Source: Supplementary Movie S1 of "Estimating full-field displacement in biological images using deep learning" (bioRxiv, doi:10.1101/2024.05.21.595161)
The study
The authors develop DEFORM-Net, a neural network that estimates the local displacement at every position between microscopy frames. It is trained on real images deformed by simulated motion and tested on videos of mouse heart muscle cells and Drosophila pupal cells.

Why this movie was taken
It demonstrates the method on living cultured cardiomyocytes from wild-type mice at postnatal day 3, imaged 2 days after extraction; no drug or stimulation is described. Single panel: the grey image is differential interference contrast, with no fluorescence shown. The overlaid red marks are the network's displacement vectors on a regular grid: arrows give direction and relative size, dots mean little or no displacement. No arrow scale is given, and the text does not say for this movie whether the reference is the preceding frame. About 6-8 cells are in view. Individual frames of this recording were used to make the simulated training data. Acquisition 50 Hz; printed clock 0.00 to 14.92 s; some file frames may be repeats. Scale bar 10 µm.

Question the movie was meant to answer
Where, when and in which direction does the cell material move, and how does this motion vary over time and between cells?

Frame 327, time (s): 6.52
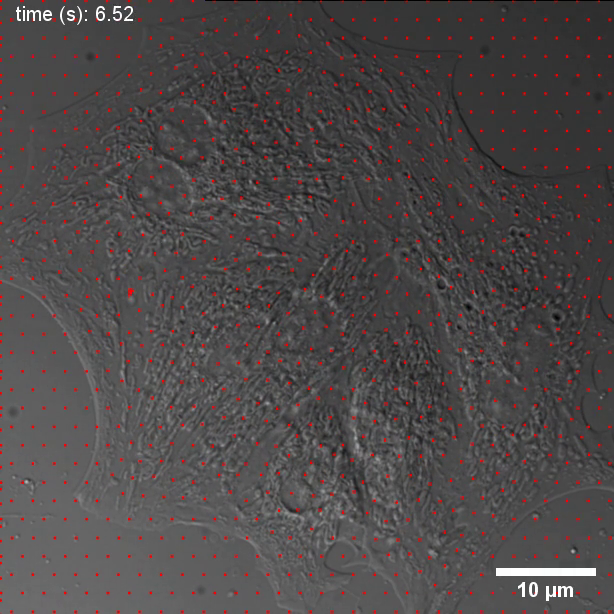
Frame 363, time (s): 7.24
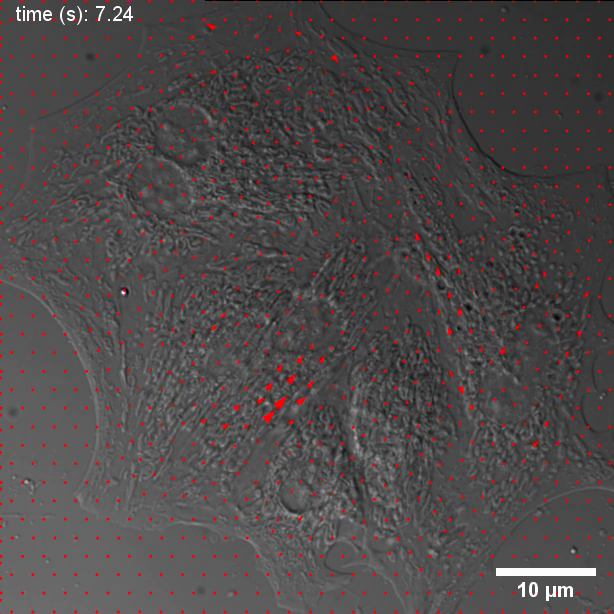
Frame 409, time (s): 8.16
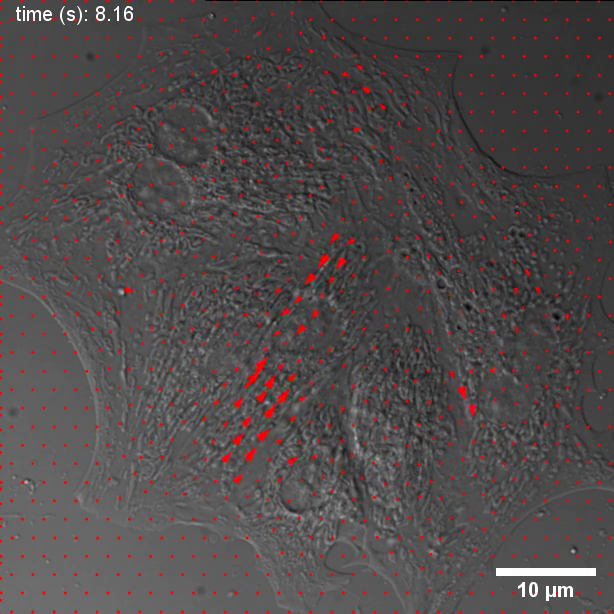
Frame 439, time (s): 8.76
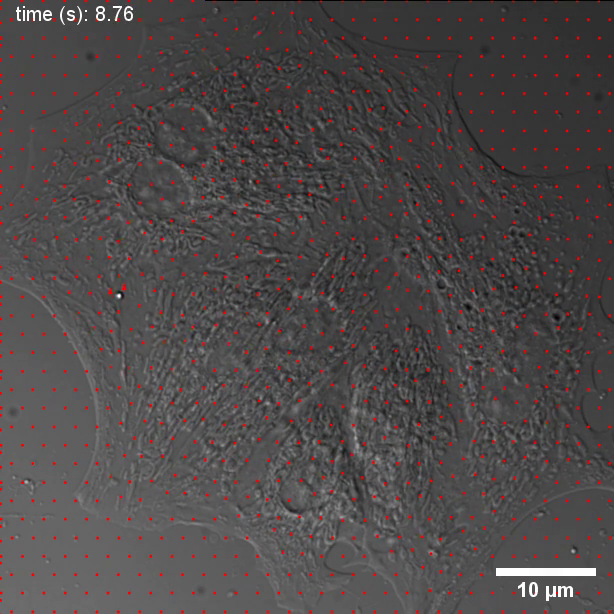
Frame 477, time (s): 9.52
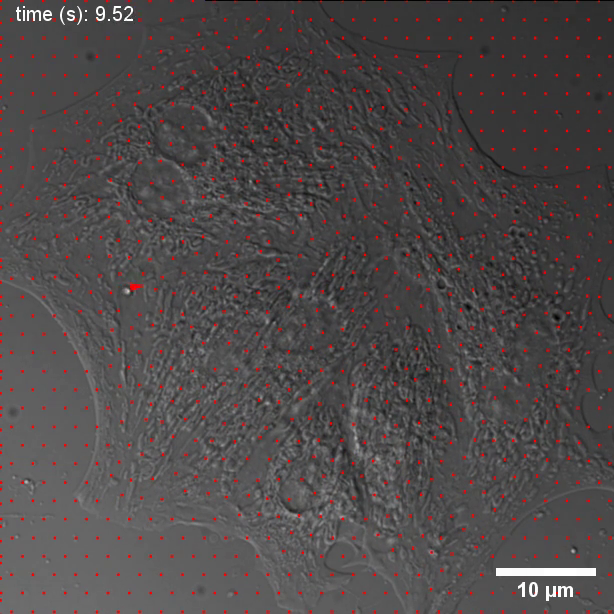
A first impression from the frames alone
The oblique cell alone makes a near-full second contraction about 0.4 s after the shared beat. Seen: at 8.16 s vectors line up along the oblique cell's fibres, while the compact cell is still and the binucleate cell barely moves. The earlier measurement gives about four-fifths of its normal stroke, reversing by 8.32 s. No other beat shows a solo stroke this large. Established: delayed local calcium release can cause after-contractions, and relaxing sarcomeres can yield unevenly and regain tension. Inference: a stroke that spans both ends and reaches most of normal size looks more like renewed activation of many myofibrils than the small patches of other beats. It may therefore be a different event (delayed calcium wave or subthreshold after-depolarisation), not just the largest rebound.

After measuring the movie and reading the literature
A heart cell's rebound, not a second beat
In one cell of a small cluster of beating mouse heart cells, a brief second shortening appears late in relaxation on all 14 beats filmed; the one picked out at 8.16 s is the fastest but is matched in size by another, so it is more likely uneven relaxation than a separate second contraction, although calcium was not measured.

The test that would decide the cause, calcium or voltage in the same cell, cannot be run: this is one cell in one contrast movie, decoded every 40 ms. What follows separates what is seen from what is inferred.

Seen. The cells contract together about once a second. The first reader noticed one oblique cell apparently contracting again at 8.16 s. That motion is real: with the arrows removed, the grey image shows it shortening along its fibres between 8.12 and 8.20 s and back at rest by 8.32 s, while the compact cell is still and the binucleate cell stays within its usual late residual. It survives three analysis windows, and the method recovers imposed shifts.

It is not alone. A late rebound follows 14 of 14 beats. End to end, this one reaches 0.73 of the stroke, and so does the rebound after the 12.96 s beat; the other twelve span 0.28-0.52. Over the whole cell only 0.40 of the systolic pattern returns, so 'near-full' holds for the distance between the ends, not the cell. Summed late arrow activity is matched after the 5.56 s beat. The event does lead in whole-cell template size (0.40 against at most 0.32), in swing, and above all in speed: 0.74 of a stroke in one step, faster than its own upstroke. Speed was one of five measures, uncorrected and examined after the event was chosen.

Inferred. Uneven sarcomere relaxation and recoil is the likeliest cause. The cell lengthens beyond rest before the rebound on 12 of 13 full beats, most deeply here, and the delay of 0.24-0.48 s is near the 3-4 Hz sarcomere oscillation in human stem-cell cardiomyocytes, which also overextend at the end of contraction. A review cites asynchronous sarcomeres under synchronous calcium in neonatal rat cells.

Against this reading: undershoot did not predict rebound size (rho 0.25); a narrow band of shortening that first looked like a recoil site changes with the analysis window and is withdrawn; direction of spread is mixed over beats; and published sarcomere oscillations average out, whereas here the cell moves. The lower end leads the upper by about one frame, too fast for one calcium wave of 50-100 um/s, but synchronous or multi-site release stays possible at about 20%.

The paper plots unlabelled third bumps in a field average and does not discuss them. The reader's own refutation by size, no separate class, is met; its other, a flat calcium signal, is untested. This is a strong example of a known behaviour.

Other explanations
Delayed calcium release in this cell, about 20%. For: single cell, both ends, partial systolic pattern, fast. Against: it is a member of a series seen on every beat, during relaxation. A single travelling wave fits poorly: lower-end motion starts in the 8.12-8.16 s step and upper-end motion in the 8.16-8.20 s step at all three window sizes; over roughly 110-160 px this is at least about 140 um/s on either scale bar even allowing 80 ms, against 50-100 um/s in PMC13754233. With 40 ms sampling the order is barely resolved, rebound peak order across 14 beats is mixed (lower first 5, upper first 7, tied 2), and multi-site or synchronous release is not excluded.
After-depolarisation or whole-cell reactivation, about 5%. For: speed. Against: 0.40 pattern return, quiet neighbours, next beat on time; electrical coupling is presumed, not shown.
Pulled by a neighbour, about 2%. The right-hand cell also moves late (rms 0.61), as after every beat (0.42-0.68).
Network, overlay or frame artefact, about 1%. Against: grey flow reproduces it without arrows, no duplicate frames among those decoded, lasts 3-4 frames, survives three window sizes.

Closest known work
Nearest: PMC13574337 (opened, passages): human iPSC cardiomyocytes, 3-4 Hz single-sarcomere oscillation, several shortening and lengthening phases in one cycle, overextension often at end of contraction, stochastic between beats. Same: timing, overextension, beat-to-beat variation. Differs: single sarcomeres, with a smooth myofibril average; here a net end-to-end rebound of one mouse cell.
PMC11327019 (opened, passages): review citing synchronous local calcium with asynchronous sarcomeres in neonatal rat cardiomyocytes, and sarcomere-to-sarcomere relaxation in myofibrils. Differs: no whole-cell rebound in passages read.
PMC7687892 (opened, passages): neonatal rat cells, 1.0 Hz beat with a minor 5.1 Hz component at 37 C, about 7 Hz when heated, fast part not coupled directly to calcium. Differs: species, frequency, heating.
PMC13542557 (opened, passages): intermittent fast internal oscillations before warming in neonatal rat cells.
PMC13754233 (opened, passages): calcium waves about 50-100 um/s in isolated cells; used for the rival.
Left as new: only that in one neonatal mouse cell the rebound reaches 0.73 of the end-to-end stroke on 2 of 14 beats, once faster than the upstroke.

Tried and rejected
Separate class by size: tied by the 12.96 s beat. Four-fifths as a whole-cell figure: 0.40 by template. Total late arrow activity as an outlier: 3107 against 3079. Undershoot predicts rebound: rho 0.25, p 0.39. Previous interval predicts rebound: rho -0.09, p 0.77. Narrow strain band as site of recoil: window-dependent. Fixed direction of spread: mixed over 14 beats. Sarcomere spacing to settle the scale: no clear peak. First flow run crashed on memory.

